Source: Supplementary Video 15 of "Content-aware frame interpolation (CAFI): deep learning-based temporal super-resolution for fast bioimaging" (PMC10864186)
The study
The authors adapt two neural networks, DAIN and Zooming SlowMo (ZS), to predict missing images between recorded ones, in time or along z, and compare them with conventional interpolation on several microscopy datasets.

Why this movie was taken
It is one of the 4D (3D + time) tests. A live C. elegans embryo expressing GFP-PH (PH domain of phospholipase C δ1, a plasma-membrane marker; shown in grey) was filmed by lattice light sheet microscopy at about 24 °C, with 301 slices 100 nm apart per volume. The data were thinned twofold in time and z, then refilled. Top: Input and Ground Truth (GT, the original recording). Bottom: BIL (bilinear interpolation), DAIN (pretrained network) and ZS (network fine-tuned on rotated and mirrored images of this dataset). Each panel prints a clock and a z-slice number; the slice changes during the movie (58 z in the first frame, 148 z in the last), and the clocks do not always agree between panels, so elapsed time is unsure. Scale bars 8 µm.

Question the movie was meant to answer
How do the images filled in by each method compare with the ground truth, across time and depth, in a living embryo?

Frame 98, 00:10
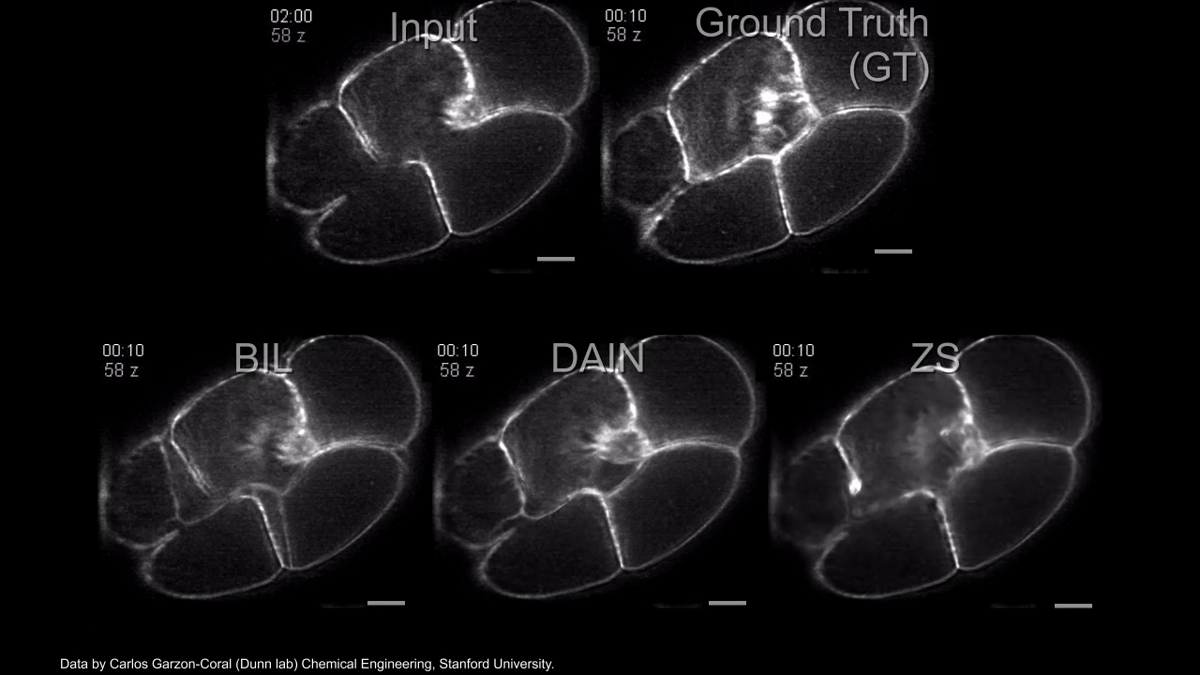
Two large blastomeres of this early C. elegans embryo cleave together at the start. GFP-PH binds PI(4,5)P2 on the inner face of the plasma membrane, so it outlines each cell and leaves the cytoplasm dark. Contacts look brighter than free surfaces largely because two membranes lie back to back. In these embryos, rapid divisions without overall growth split the cytoplasm into ever smaller cells. Each cleavage needs an actomyosin ring to draw in a furrow and new membrane to seal the daughters.

In the first ground-truth volumes, at 00:00, the two cells are whole and share one straight contact. The next volume catches both half cut, in Input and ground truth alike: a notch enters the left cell from its free surface and a gap still joins the central and lower-right lobes. One volume later, at 00:10, the ground truth shows five closed profiles meeting at tight junctions, so both cuts have sealed in this plane. More cells may lie above or below. The central cell holds bright patches and curved threads beside its right-hand neighbours, probably folded membrane or a contact cut nearly face-on, though internal membranes are possible.

The Input still shows the half-cut state because the sealed volume was withheld from it; its clock (02:00 against 00:10) cannot be used to order the two. BIL doubles some boundaries and ZS leaves one ending in a bright tip, so neither is evidence of extra membranes or a furrow.

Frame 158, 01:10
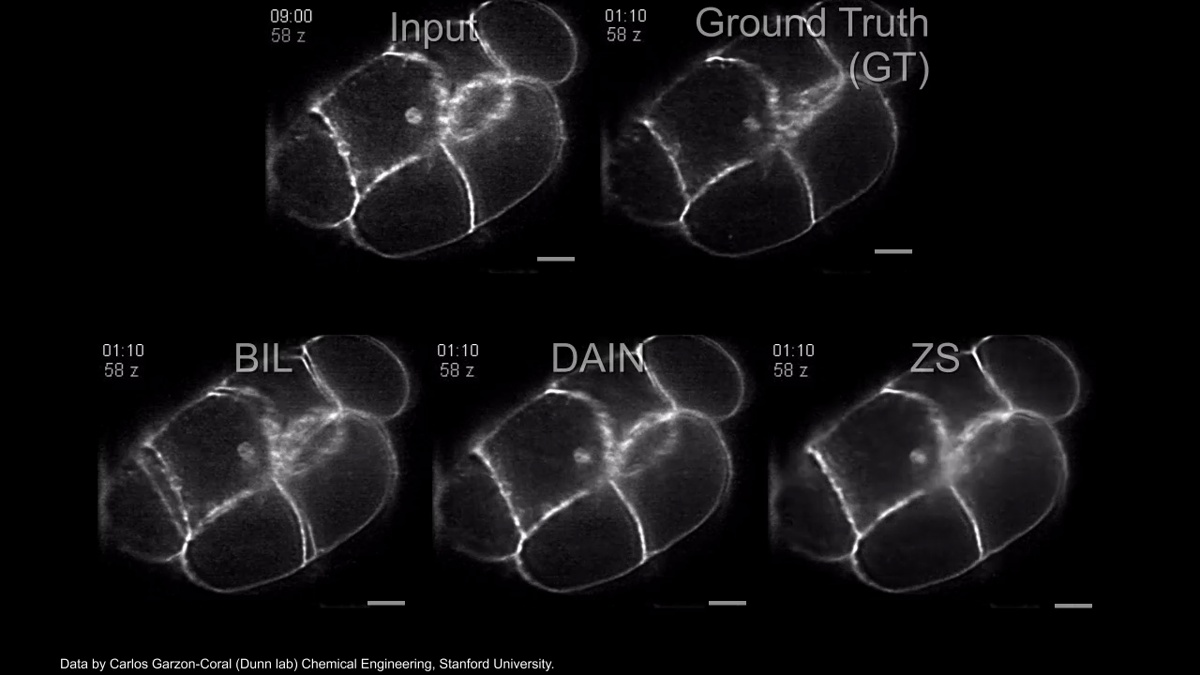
The new daughters tighten their contacts while the upper-right cell rounds and then changes sharply, probably dividing largely out of this plane. The sealed partitions persist through every later volume, as expected after completed cytokinesis. The bright fold at the lower-left junction also resolves into a sharp three-way contact.

The large upper-right cell becomes a smooth, nearly circular profile by 00:50, consistent with mitotic rounding. A small membrane loop sits on its lower edge from 00:40. Late at 00:50 its outline flattens, and by 01:00 a smaller, rounder profile remains, with a separate dark region between it and the central cell. A new ring of textured membrane appears below it and by 01:10 narrows to an oblique streak in the ground truth, probably a curved contact cut nearly face-on. This sequence fits division, but no clear furrow links the two states, so cells sliding through this fixed plane could also explain it.

The central cell keeps a membrane-labelled disc about 4 µm across by the printed bar, possibly an engulfed polar body. BIL's doubled contacts are two moments blended.

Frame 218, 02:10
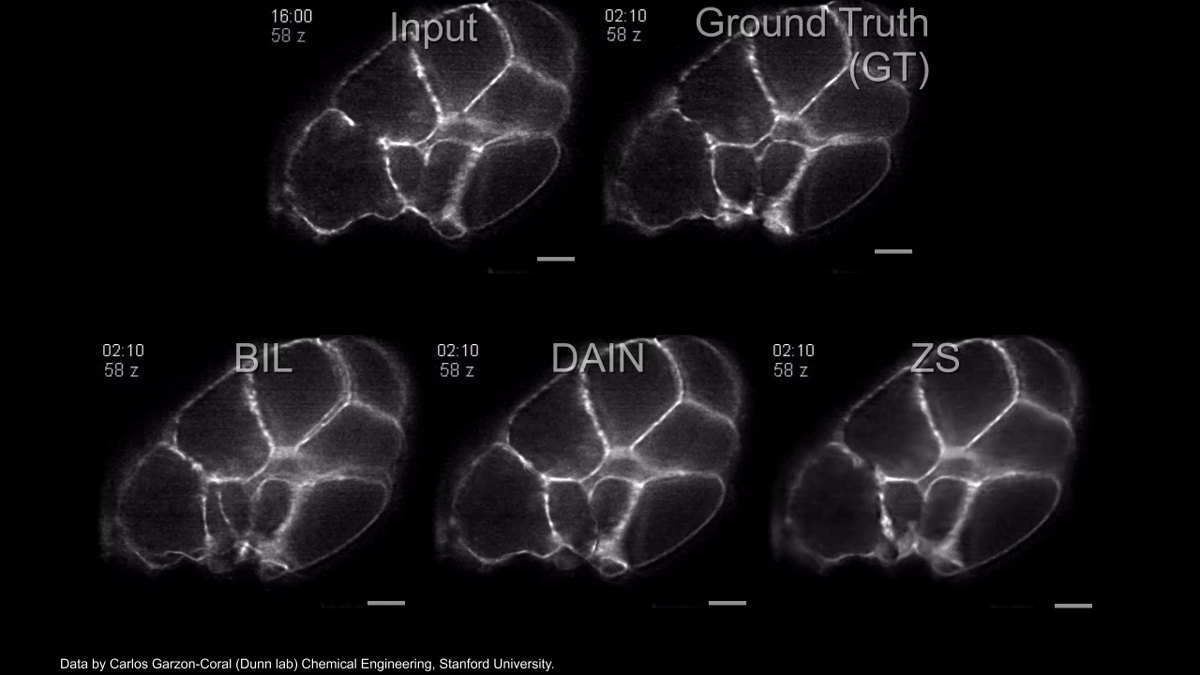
Two large blastomeres round up and then cleave almost together. By 01:40 the disc-bearing cell, now the left-hand one because its leftmost neighbour has left the plane, and its right neighbour have smooth, bulging outlines, consistent with mitotic rounding, in which cortical tension rises. The right cell indents first, late at 01:50, while the left cell is still an uncut oval. At 02:00 a ragged notch enters the left cell from its free outer surface and then deepens inward with a bright tip. The Input at 02:10 still has a gap ahead of this tip, while the ground truth shows an almost continuous partition. A contractile actomyosin ring probably drives this one-sided ingression; in the earlier AB division the furrow likewise enters from the outer surface (PMC6983721). The right cell becomes two profiles, and such close timing fits AB descendants, which divide nearly synchronously (PMC7972452).

The lower wedge narrows over the same volumes, then shows two slim compartments with ruffled membrane at its outer edge. It could be dividing with its furrow close to this plane, or neighbours could be pushing into it. The textured streak condenses into a compact junction, supporting an oblique contact. The disc fades by 01:40, and a fainter spot reappears in the upper-left lobe from late 02:00, so it probably left the plane rather than being destroyed.

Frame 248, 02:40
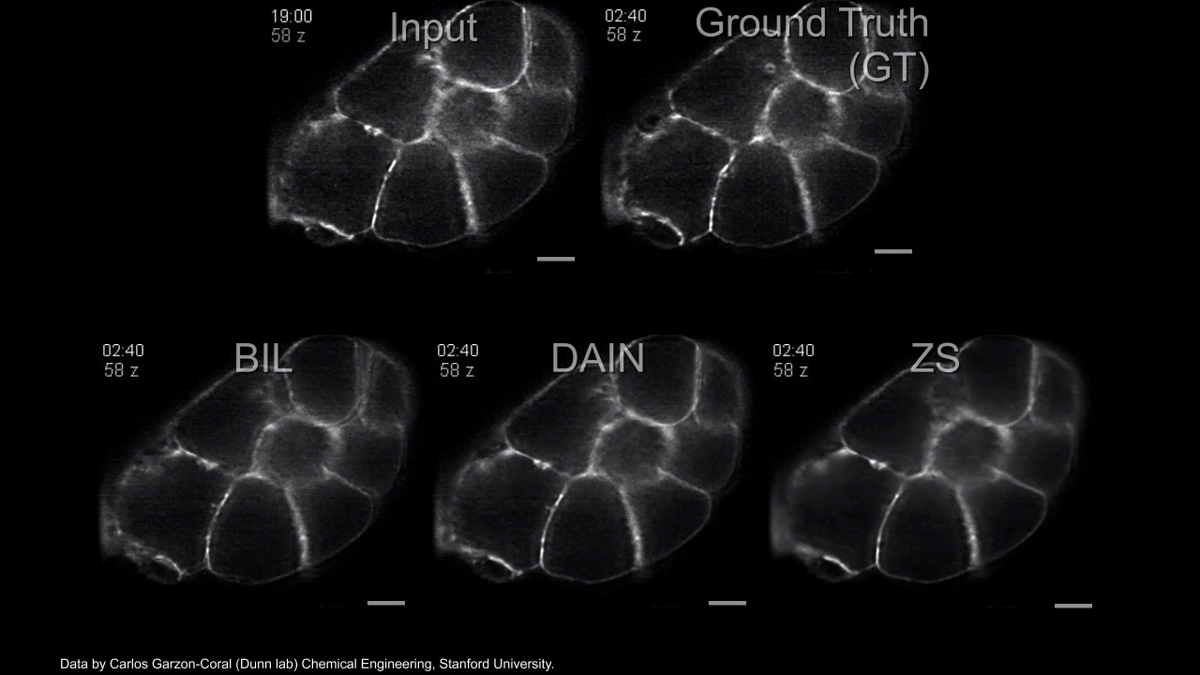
The left-hand cell finishes cytokinesis and its neighbours then rearrange. The left-hand partition, nearly complete before, seals by 02:20 and stays as a continuous beaded contact.

Below the central junction, the ruffled membrane first brightens between the two slim compartments, then retreats to the free edge and is almost gone by late 02:30. One wide wedge cell remains, smooth-edged by 02:40. The compartments may have been lobes of one folded cell surface grazed by this plane, whose folds flattened as the cell bulged into it; membrane held in ruffles can be spent on such spreading. A cleavage running nearly parallel to this plane would look similar, with new membrane cut face-on and one daughter then filling the plane. Its coincidence with the two visible cleavages keeps that reading open, and this single slice cannot separate them.

The upper cell rounds against its neighbours, perhaps approaching mitosis. The compact junction beneath it opens from a small textured patch at late 02:20 into a hazy profile about 15 µm across by 02:40, by the printed bar. This is probably a cell from another depth rising into the plane, its fuzzy rim an oblique contact. At 02:40 the ground truth also shows a tiny membrane ring in the upper-left cell, possibly a vesicle, which the interpolations do not clearly show.

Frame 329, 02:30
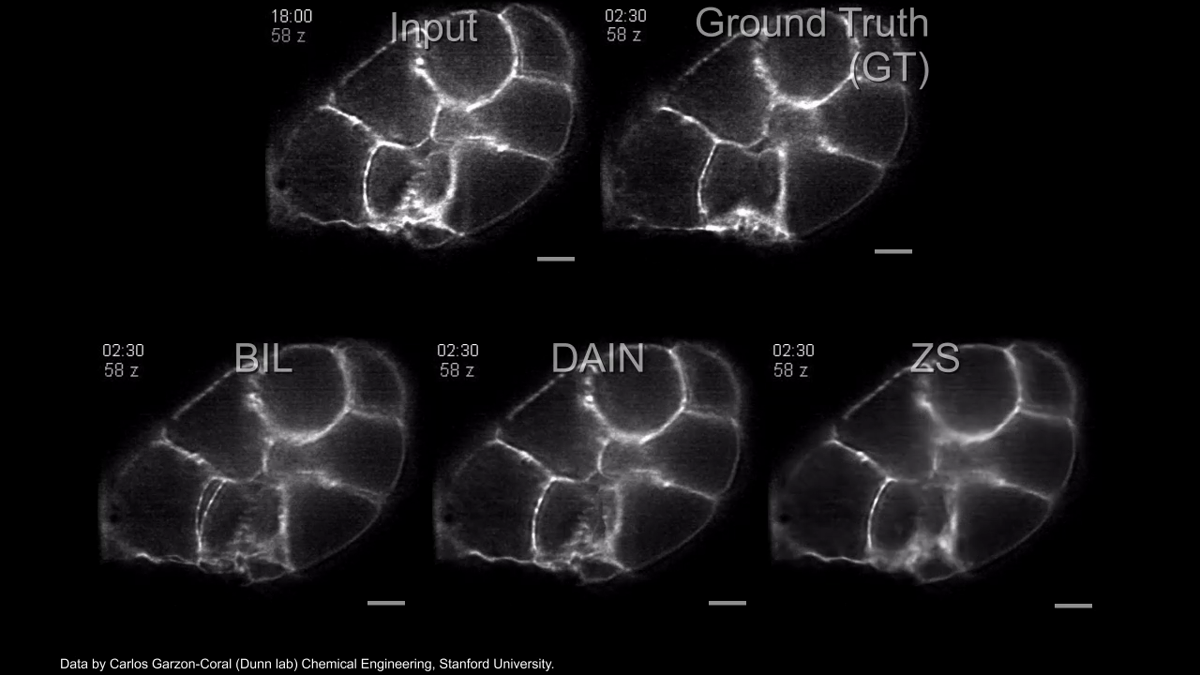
The forward recording ends just after 03:10, then playback reverses: every clock runs backward and the same shapes return in opposite order, so the wedge cell's refolding at 02:30 is not biology.

Up to that end, the central cell spreads into this plane, pushing its neighbours apart. At 02:40 its profile was hazy; by 03:00 a sharp rim encloses it, which fits a cell bulging up from another depth. At 03:10 it stretches into an oblong toward the right-hand cells, and in the next ground-truth volume it is a shorter closed oval with a rounded, textured profile where its far end had been. Spindle elongation and cleavage would give this order, but I see no clear furrow, so a second cell entering the plane remains possible.

The lower-left cell's free edge scallops around small pockets from about 02:50, then smooths in the last volume. This is probably cortical ruffling or blebbing, though a small body between cell and eggshell could also indent it. The wedge cell shows a small membrane ring in that last volume, possibly a vesicle.

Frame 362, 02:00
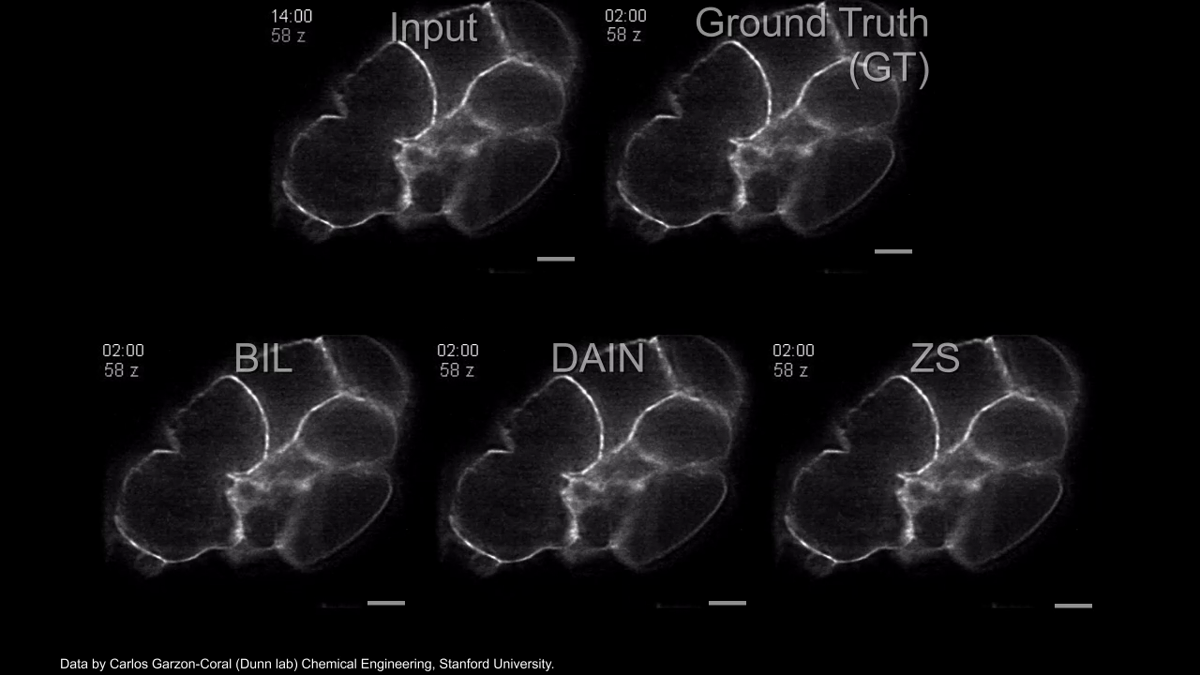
Playback still runs backward, so the left blastomere appears to un-divide; read forward, this is the cytokinesis described earlier. At 02:00 its two lobes share open cytoplasm, with only a ragged notch in the free surface. The notch then deepens with a bright tip and reaches the inner junction, making a closed partition by 02:20. This takes about four steps between ground-truth volumes, or two to three minutes on the Input clock, a plausible pace for *C. elegans* furrowing; twenty seconds would be implausibly fast, so the Input clock is probably nearer real time.

The right-hand pair already has a faint contact between them while the left cell is open, so the right division runs slightly ahead.

In forward order, the left cell's upper lobe first bulges into the upper cell, their contact straightens, and by 02:30 the upper cell bulges back. This fits cortical tension falling in the new daughter while the upper cell stiffens, perhaps approaching mitosis, although movement through this plane could contribute.

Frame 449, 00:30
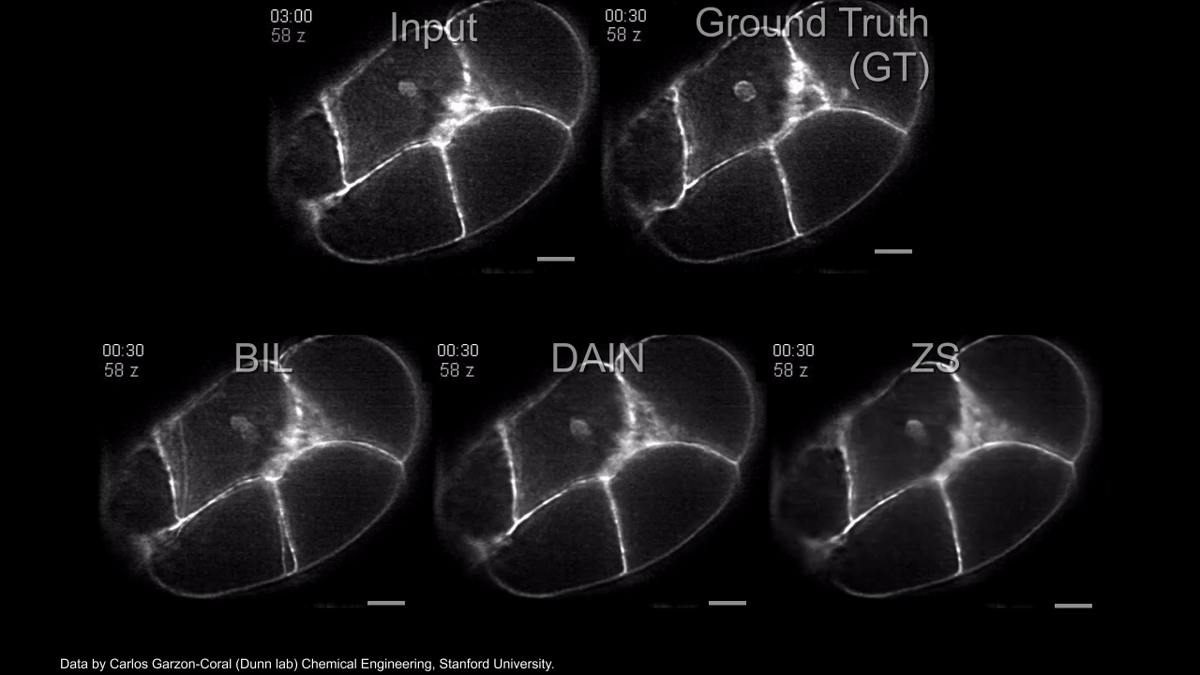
Playback is still reversed; read forward from 00:30 to 02:00, these cells run from a quiet, packed state through rounding into cleavage. The disc-bearing cell keeps a firm contact with its leftmost neighbour until about 01:20. That contact turns ragged, with bright patches and dark pockets, by 01:30 and is gone by 01:40. The neighbour probably leaves this plane as the disc cell swells into its place and rounds. Tracing it back this way confirms that the left cell that later cleaves is the central daughter of the opening division, and the right-hand cell that pinches is the lower-right daughter, which rounds likewise. Both therefore probably go from one cleavage to the next within this recording.

The Input clock gives the steps from 00:30 to 02:00 about eleven minutes (03:00 to 14:00), plausible for much of one early *C. elegans* cell cycle.

Around 00:40 a small membrane loop appears between the large upper-right cell and the cell below, then a textured ring by 01:00. An out-of-plane division or a bulging neighbour could produce either. The disc's membrane-labelled rim at 00:30 supports an engulfed polar body without proving it.

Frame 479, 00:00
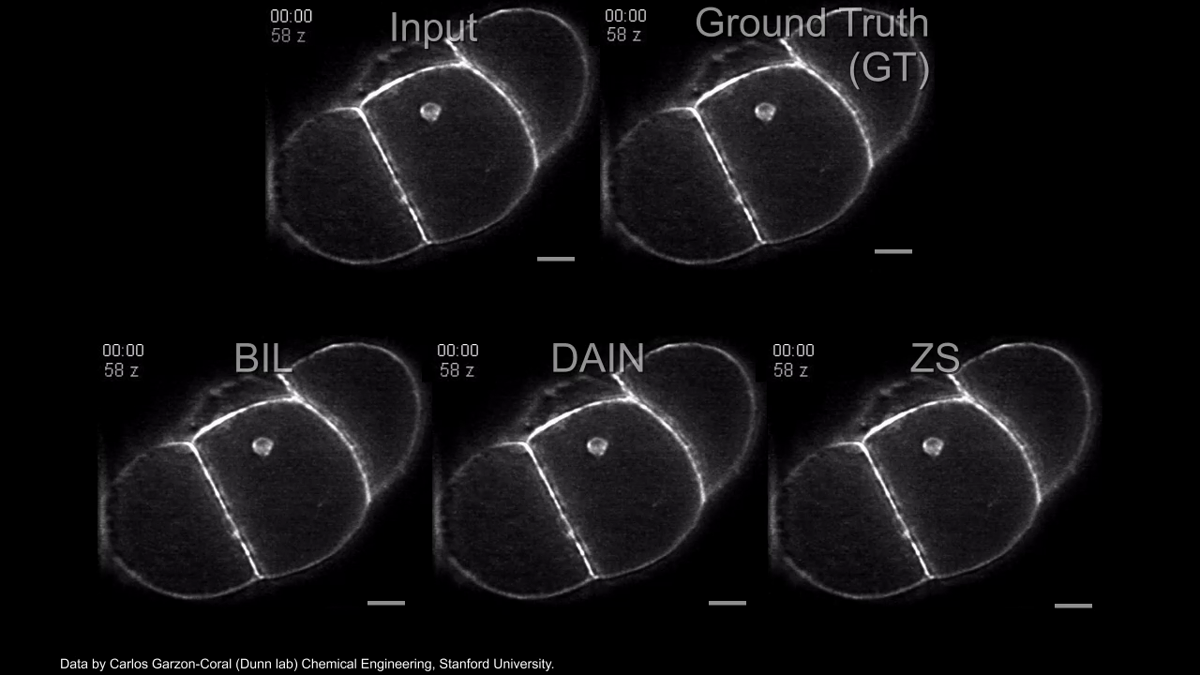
Playback reaches its start here, and the reversed frames retrace the opening cytokinesis. Read forward, two large neighbours share one straight contact at 00:00, each undivided in this plane. A second ground-truth volume still shows them whole, then both Input and ground truth catch them partly partitioned. The left cell yields the leftmost and lower-left profiles, and the disc-bearing cell yields the central and lower-right ones.

The layout fits a four-cell embryo, with ABa and ABp dividing together as these sisters normally do (PMC5058509), P2 at the far right and EMS grazed at the upper edge. Those identities are inferred. Going from whole to deeply cut takes one step between ground-truth volumes and sealing one more, whereas the later cleavage took about four steps from notch to seal. The first furrows may have been better aligned with this plane, or more time may have passed here than the clocks show.

The disc leaves the plane before cleavage, being already absent from the second volume while the cells are whole, and returns in the upper daughter by 00:30, as an engulfed polar body could. A dark angular profile beside bright folds then shrinks to a junction, probably a neighbouring cell's tip withdrawing. Crossing membranes in the interpolations near 00:00 merge whole and cleaved states.

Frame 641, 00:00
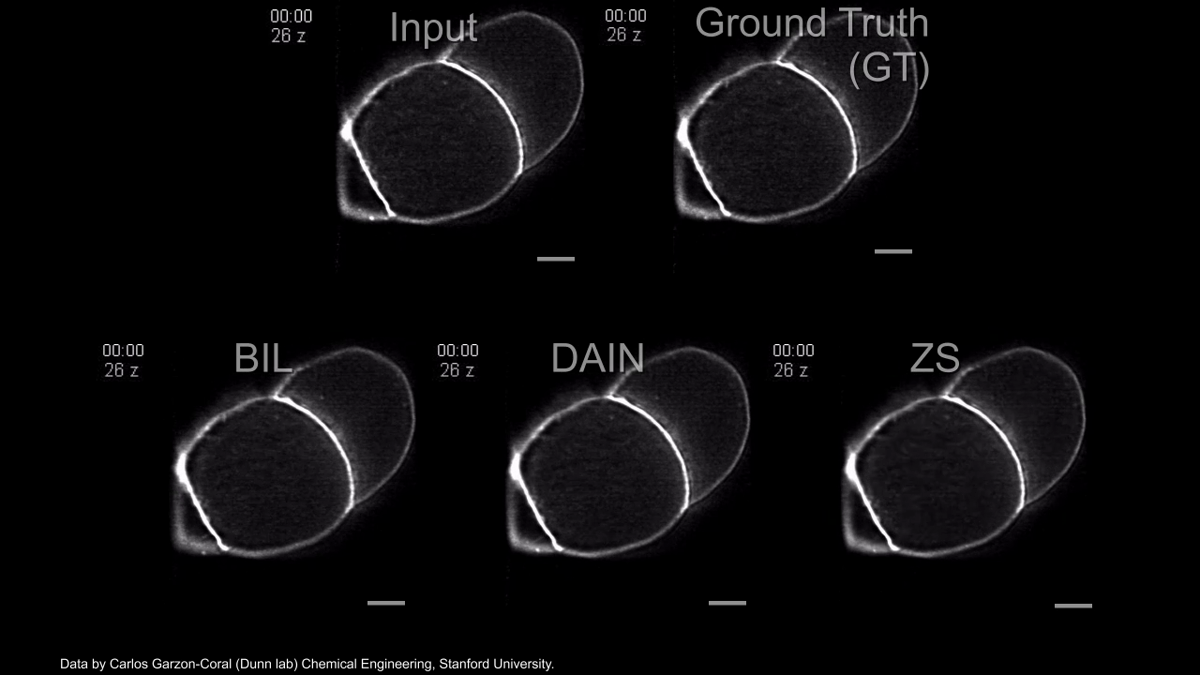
The embryo is now held at a single moment while the view steps through its depth (58 z to 26 z), so these changes show cell architecture, not behaviour. The contact between the left and disc-bearing cells stays one straight, unbroken sheet with no furrow at any level shown, supporting both cells being whole at 00:00.

The disc proves to be a hollow body: a ring at 50 z, a hazy cap at 44 z, gone by 38 z. A membrane-bound sphere inside the cell fits an engulfed polar body; AB blastomeres normally take up the second one, about five minutes into the four-cell stage (PMC11581207). Its shallow extent explains how small shifts could hide it earlier.

The interior of putative EMS drops out by about 44 z. A beaded fringe, probably its folded margin, stays along the disc cell's outer surface to about 31 z and gives way to a smoother edge by 26 z. The disc cell still bulges into putative P2, perhaps through higher cortical tension, which AB cells have in other work (PMC12236823). The left cell dwindles to a corner, though its straight outer edge may be the recorded volume's limit.

By the bar this embryo is about 80 µm long, against a usual 50, so sizes read from the bar are probably too large by about 1.6 times.

